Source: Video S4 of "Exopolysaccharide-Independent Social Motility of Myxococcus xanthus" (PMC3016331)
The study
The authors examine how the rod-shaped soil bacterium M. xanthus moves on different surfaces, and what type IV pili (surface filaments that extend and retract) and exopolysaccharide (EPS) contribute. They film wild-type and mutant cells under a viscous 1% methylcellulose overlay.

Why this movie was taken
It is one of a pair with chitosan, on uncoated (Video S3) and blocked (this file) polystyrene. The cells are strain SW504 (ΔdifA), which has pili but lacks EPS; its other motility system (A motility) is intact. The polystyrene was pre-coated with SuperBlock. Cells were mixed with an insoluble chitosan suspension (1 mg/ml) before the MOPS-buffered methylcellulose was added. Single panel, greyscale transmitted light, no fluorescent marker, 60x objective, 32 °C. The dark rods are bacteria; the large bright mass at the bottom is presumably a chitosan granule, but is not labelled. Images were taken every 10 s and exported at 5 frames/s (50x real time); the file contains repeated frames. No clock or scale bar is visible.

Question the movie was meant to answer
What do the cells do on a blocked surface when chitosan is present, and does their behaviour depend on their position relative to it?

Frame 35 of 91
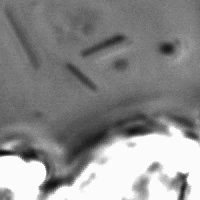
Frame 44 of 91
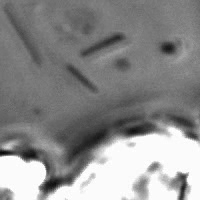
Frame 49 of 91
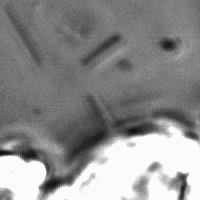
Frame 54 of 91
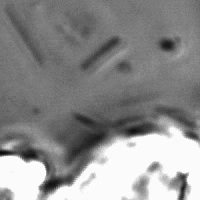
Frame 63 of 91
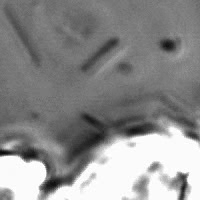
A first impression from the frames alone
One-step, pole-first capture across about one cell length, displaced along the cell's new axis. Seen: for most of the first half this rod only wobbles, with its granule-facing pole about one cell length from the edge. In one image step a rod of the same apparent length (by eye) has its leading pole at the edge. Its centre has moved by nearly one cell length. The displacement direction matches the new long axis to within several degrees, but differs from the old axis by about 20 degrees. Known: retracting type IV pili pull a cell pole-first, and pilin is reported to bind chitosan. Inference: one retraction, or a short burst, along a single line of force would turn the cell onto that line and reel it in. If so, the pilus reached at least about a cell length, and chitosan replaced EPS as anchor and perhaps as retraction trigger. The long quiet wait suggests that finding the target is the limiting step, and pulling is not. The transit was not imaged.

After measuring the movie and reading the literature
Bacterium yanked pole-first onto a chitosan grain
After about 100 seconds of only slow drift, one bacterium moves most of its own length within one 10-second interval and ends with one tip against a chitosan grain; the paper already shows this event in Figure 3B and attributes it to retracting pili.

The tests that would decide the cause cannot be run: no movie shows pilus mutants or inert granules beside chitosan, and the transit falls between two exposures. What follows is one event, by 1 of 3 free rods in this movie.

A pilus-bearing cell that lacks its own exopolysaccharide lies about one cell length from a chitosan granule, nearer than the other two free rods. For about 100 s it only drifts and turns by about ten degrees. One exposure later, 10 s by the paper's Fig. 3B, its nearer pole is at the granule. The centre moved 0.70-0.75 cell length as measured, or 0.88 if the tip is hidden in the granule's dark rim, and the axis turned about 21 degrees. Equal length is assumed: only 28-35 of 43 px stay visible. Afterwards the contact end stays put and the free end swings, so the cell is held by one pole.

The favoured explanation is the authors': pili caught chitosan and retracted. They report jerky motion toward granules within pilus reach, none with cellulose, and loss of surface pilin with chitosan. A pole-first approach is seen in 2 of 2 chitosan movies. The S3 cell, however, needs about four intervals and already points along its path, so one-step capture with a turn is 1 of 2.

Several added inferences do not hold. The line from starting pole to contact differs from the new axis by 11-17 degrees. A rod simply towed by its front end would finish at 62.5-70 degrees; it was seen at 62-65. The alignment therefore says nothing on whether one retraction or several acted. One wait cannot show that target finding is limiting. Nor is chitosan needed for a jump of this size: in S2, on the blocked surface without it, 1 of 1,155 linked steps exceeded one cell length, although the 99th percentile was 0.28.

The neighbouring rod, a dark spot and a body at the granule edge also made their largest changes so far in the same step, and the edge body began earlier; the granule, left rod and small dot did not change. A local flow pulse stays a minor rival, because objects moved in different directions and the cell remained attached. Drag from the towed cell could explain the nearest neighbour.

The event is plotted and explained in the source paper. Later work shows pilin binding chitosan and dynamic labelled pili on M. xanthus cells. What remains is kinematic detail of a single event, so I score it low.

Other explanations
1. Transient flow or local mechanical disturbance. For: three neighbouring objects show their largest change so far in the same step, one of them already moving before it. Against: granule, left rod, small dot and empty field do not move; the objects move in different directions (upper rod's centre down 4.6 px, spot up 3.5 px); the cell stays held by one pole. The upper rod's near pole falling about 8 px could be drag from the towed cell. About 12%.

2. Ordinary motility that happened to end at the granule, with sticking on contact. For: 1 of 1,155 steps in S2 is 1.12 cell lengths, and the crops look like a genuine move. Against: 99th percentile there is 0.28 cell length; here the move ends at the granule. About 9%.

3. A different cell: the free one left and another arrived. For: transit unseen, and the visible length falls from 43 to 28-35 px. Against: no second rod appears, one disappears exactly when one appears, and the tip lies in the dark rim. About 3%.

4. A motility. Too slow in this assay: the pilA strain averages under 1 um/min in Fig. 1B. Under 1%.

5. Missing exposure or splice. Fig. 3B gives 10 s for this interval and slow landmarks are continuous. Under 2%.

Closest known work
NEAREST: PMC3016331 (source, opened): same event, same pilus explanation, same reach argument. What is left as new is only the kinematics of one event.

PMC4731782 (passages read): same strain SW504 in methylcellulose on polystyrene; more upright tethering, higher instantaneous velocity, larger deviations between movement and cell axis. No chitosan capture in the passages read.

PMC12691611 (passages read): pilin binds chitosan and glucosamine through W146; supports the anchor chemistry, but shows no cell being pulled to a granule in the passages read.

PMC7668184 (passages read): fluorescent dynamic pili on M. xanthus cells on carboxymethylcellulose; different anchor.

PMC4263163 (passages read): P. aeruginosa slow pulling against fast slingshots; a known kind of jump, without a granule.

PMC12146716 (abstract only): V. cholerae competence pili retract to take up chitin-bound DNA; not cell capture.

PMC164356 (recalled as Li et al. 2003, which the source cites for EPS- and chitosan-triggered retraction): could not be opened.

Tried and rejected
Whole-field drift or jolt: rejected by the static granule, left rod and small dot. Missing exposure: not supported. Dark-threshold segmentation of the rod after contact merged it with the granule shadow (frames 52 onward) and was replaced by difference-image fits. The a check script returned nothing and was rerun. The first linking of cells in S1/S2 was too loose; stricter mutual-nearest linking was used and the largest steps inspected. S1 stays unreliable: 244 links, 2 above 0.8 cell length, and many cells tilt or stand. The match of displacement to the new axis was rejected as independent evidence for one force line, because towing predicts it. In S3 the upper end of the captured cell is uncertain where it overlaps another rod.

